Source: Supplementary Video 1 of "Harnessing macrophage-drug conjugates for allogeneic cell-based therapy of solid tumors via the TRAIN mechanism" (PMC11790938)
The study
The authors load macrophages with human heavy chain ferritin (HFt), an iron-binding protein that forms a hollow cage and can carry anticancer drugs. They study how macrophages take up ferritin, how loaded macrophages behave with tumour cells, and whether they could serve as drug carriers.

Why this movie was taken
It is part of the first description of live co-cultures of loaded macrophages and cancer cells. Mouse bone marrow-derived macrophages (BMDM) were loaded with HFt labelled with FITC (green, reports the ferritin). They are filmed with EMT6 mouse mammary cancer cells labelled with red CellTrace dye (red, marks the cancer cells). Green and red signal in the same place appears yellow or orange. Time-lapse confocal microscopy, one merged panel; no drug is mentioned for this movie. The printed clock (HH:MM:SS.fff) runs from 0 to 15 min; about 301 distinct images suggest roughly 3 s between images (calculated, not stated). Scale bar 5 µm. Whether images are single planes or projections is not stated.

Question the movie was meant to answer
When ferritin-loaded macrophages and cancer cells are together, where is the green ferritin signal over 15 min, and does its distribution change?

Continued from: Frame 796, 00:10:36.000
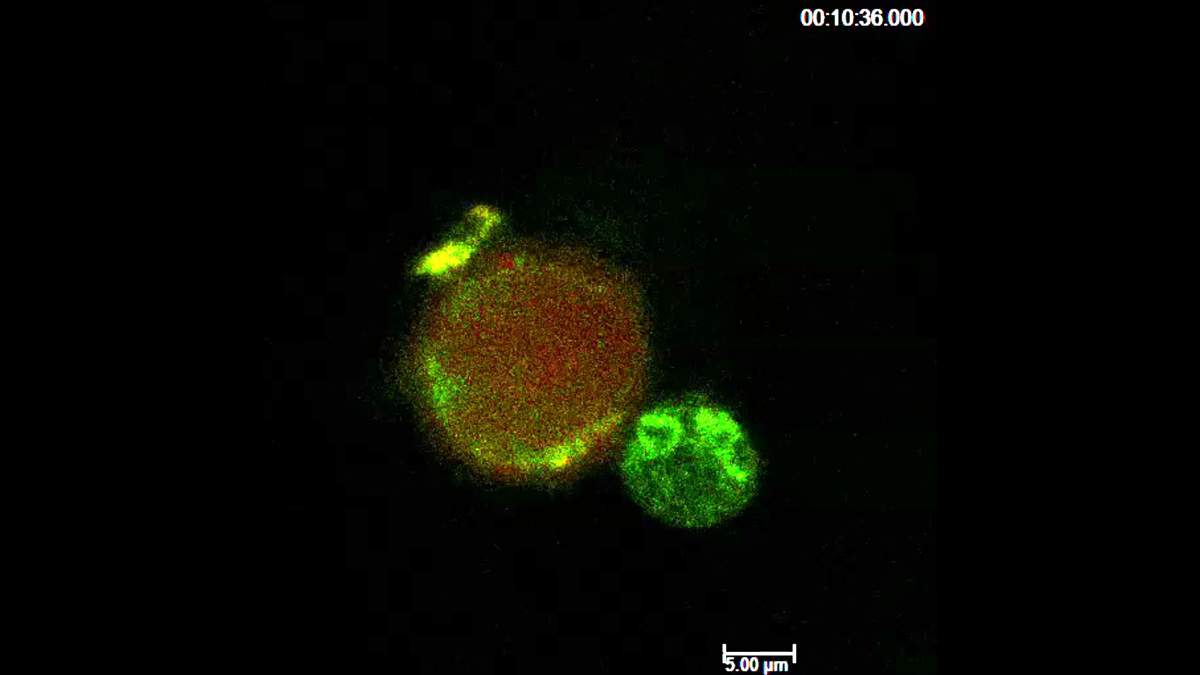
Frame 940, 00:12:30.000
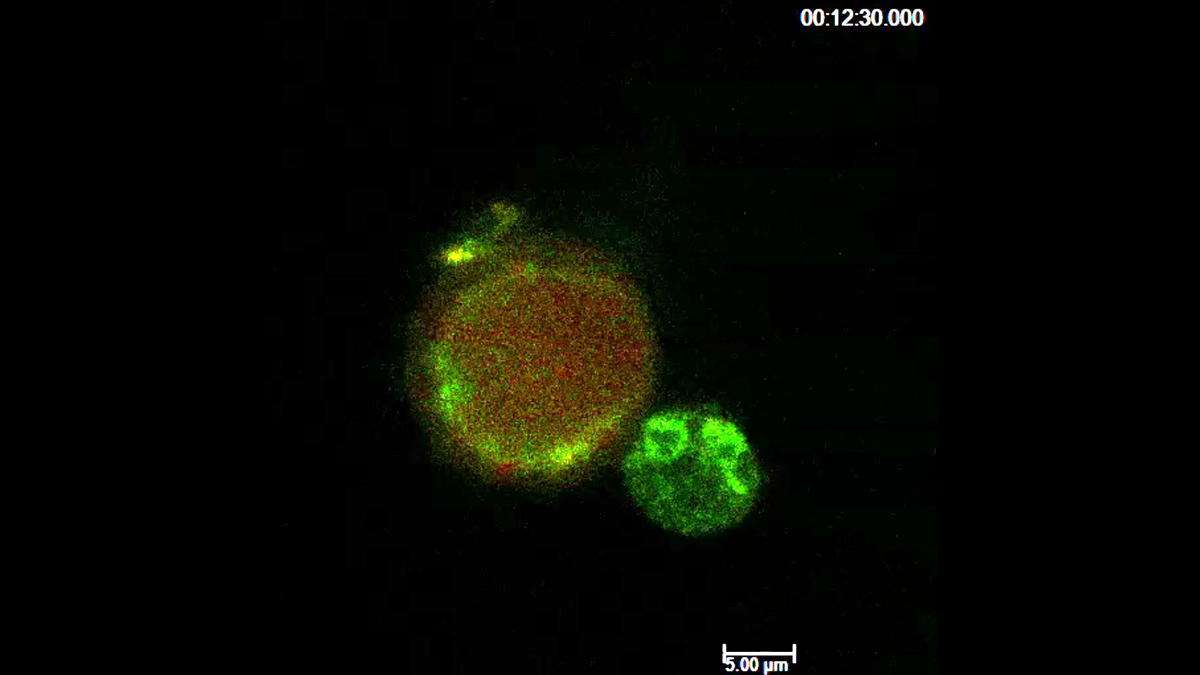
Ferritin signal in the EMT6 cell settles into a ring around a smooth, CellTrace-rich interior, probably a large nucleus. The ring becomes more complete on the side opposite the main ferritin-positive compartments, with a band of tumour-labelled cytoplasm outside it. A CellTrace-rich patch also recurs outside the arc facing the macrophage. This placement favours internal compartments squeezed between nucleus and cell surface, although out-of-focus tumour margin could form the outer band. No further cell-wide jump in ferritin signal is obvious.

The arc separates into beads again by 10:54 before partly blending, which weakens my fusion idea; several clustered endosomes fit better. The patch on the far side likewise splits into two lobes by 11:33.

Outside, the double-labelled body shrinks steadily from nearly 4 to about 2.4 µm and its hook dims, through retraction, loss of material or focal drift; no transfer is visible. The rounded macrophage drifts with its neighbour but keeps its ringed vacuole and bright cargo.

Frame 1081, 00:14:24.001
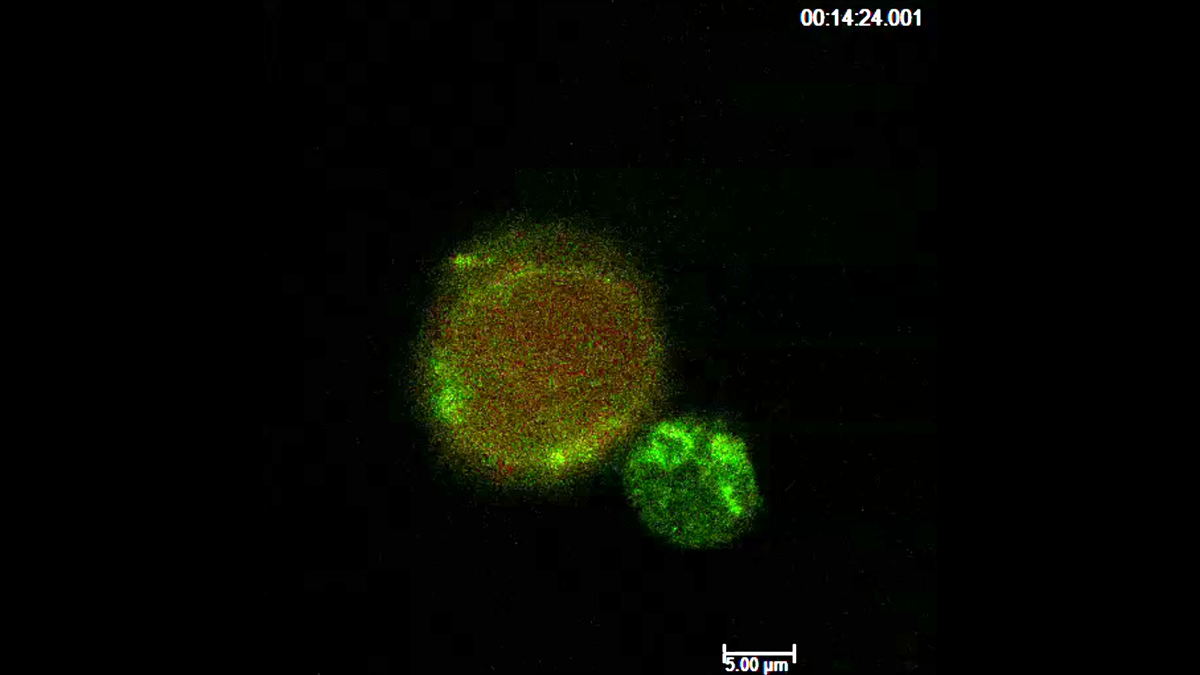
The EMT6 cell carries a more even ferritin-channel signal, now reaching the outer cytoplasm beyond the ring as well as the region inside it. The CellTrace-rich interior becomes less sharply set off, chiefly on the side near the peripheral compartments. Ferritin or freed FITC may be spreading through the cytoplasm, but CellTrace, which has begun to fade by several percent, or a section grazing the probable nucleus would look similar. The compartments persist in place, and one bright spot stands out as the arc facing the macrophage dims, so their contents have not fully dispersed.

The tumour margin beside the double-labelled body extends by about half a micrometre, mainly after 13:27, and so does the margin round toward the macrophage, while that body thins to a faint streak and its hook is lost by the end. Because the edge spreads well beyond the body, a focal shift or slight flattening of the tumour cell fits better than local engulfment.

The rounded macrophage moves about 0.9 µm, roughly along the tumour border. Its ferritin-rich compartments dim, continuing the gradual decline seen since the start, and its ring becomes ragged, perhaps through remodelling or defocus. Bleaching or slow release fits the smooth fall; without a matching bright gain next door, this is not evidence of sudden unloading.

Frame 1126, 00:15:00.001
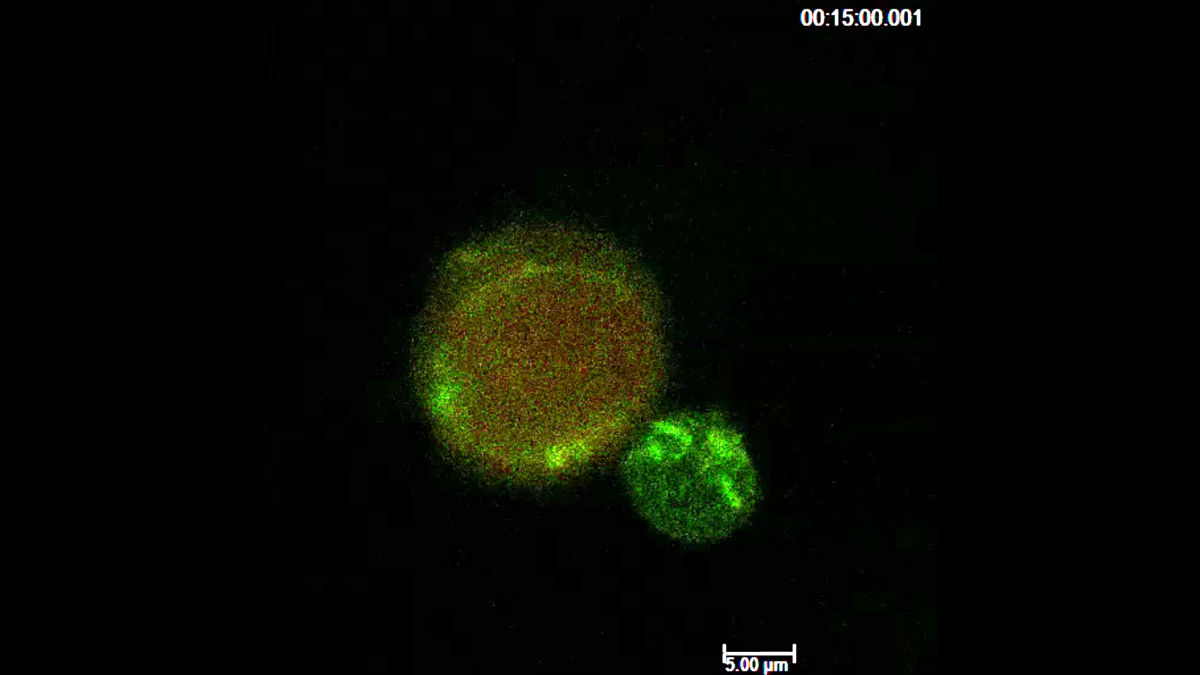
The co-culture settles into a stable state in these last 36 s. The macrophage remains the most ferritin-rich cell, while the EMT6 cell keeps diffuse ferritin-channel signal and peripheral compartments, with no further clear gain. The beaded arc facing the macrophage and the patch on the far side hold their positions, as expected of endosomes anchored near the tumour surface, though location inside the cell is still inferred.

The macrophage's ring becomes distinct again by 14:42, so its ragged look was probably a passing change of section, not lasting remodelling. The macrophage shifts only 0.2–0.3 µm along the tumour border and stays next to it. The remnant of the double-labelled body flickers and ends as a faint patch, which leaves engulfment unproven.

Over 15 min, ferritin signal spreads from mainly the macrophages to the tumour cell as well, while the macrophage's own signal falls by about half. Transfer could explain this, but no handover was seen. The tumour gain is real in the ferritin channel and not a product of CellTrace fading; freed FITC, a release from acid quenching, autofluorescence and focal drift remain alternatives.

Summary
Macrophages store FITC-ferritin in internal compartments while touching or lying beside a CellTrace-labelled EMT6 cell. At 00:00 ferritin is concentrated in the rounded macrophage, a compact body and a double-labelled body, and the tumour interior has little. By 02:42 two mixed spots and a faint band sit on the tumour margin, and the double-labelled body has shifted strongly toward ferritin signal. The rounded macrophage draws up to the tumour cell by about 04:24. Ferritin-positive compartments brighten around the tumour periphery until about 05:12, then level off. A faint signal builds in the EMT6 interior by 06:48, rises steeply from about 07:50 to 08:30 across the whole cell, and then climbs slowly. It forms a ring around a probable nucleus by 12:30, then becomes more even, while the peripheral compartments persist to 15:00. The compact and double-labelled bodies dwindle. The rounded macrophage keeps its ringed vacuole but loses about half its measured ferritin signal, smoothly from the first minute, as bleaching or steady release would do.

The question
Ferritin signal starts mainly in the macrophages (00:00) and ends in both the macrophage and the EMT6 cell (15:00), so its distribution does change. Peripheral compartments are clear by 05:12, and diffuse signal by 08:42. The movie answers where the signal is, but only partly whether ferritin moved. The tumour gain is real in the ferritin channel: CellTrace stays steady while it rises, and the surroundings stay dark. The pattern fits transfer, and the paper's second co-culture movie shows the same order, with spots first and diffuse signal later, in one tumour cell while its neighbour in the same field gains far less. Yet no handover is visible, the macrophage shows no extra loss during the steep rise, and there is no unloaded control to separate intact ferritin from freed FITC, release from acid quenching, autofluorescence or shifting focus. Location inside the tumour cell is likely, not proven.

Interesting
1. Peripheral compartments level off before the steep cell-wide rise. Endosomes may take up ferritin and then leak it or its dye, or a leakier membrane may admit FITC separately. The signal also reaches the probable nucleus, which an intact 24-subunit cage should not enter by simple diffusion, so small fragments, freed dye or out-of-focus light may contribute. I am fairly sure of the order, unsure of the cause. Tests: separate channels, z-stacks, a galectin-3 reporter for endosome damage, a membrane-impermeant viability dye, and ferritin labelled with a second fluorophore.

2. The double-labelled body shifts toward ferritin signal within 3 min and later dwindles beside the tumour cell. It could be a macrophage phagosome holding tumour material, with ferritin-bearing vesicles fusing or its pH rising. Confidence is low. Tests: a macrophage membrane marker, LAMP1, and a pH-insensitive label on ferritin.

3. The macrophage keeps a ferritin-lined ringed vacuole for 15 min while its overall signal decays smoothly, with no step when the tumour cell brightens. This may be a stable storage compartment in a bleaching cell, or slow release from elsewhere. I am fairly sure the ring persists, but unsure about release. Tests: Rab7 and LAMP1 imaging, bleaching controls, and ferritin measurement in the medium.

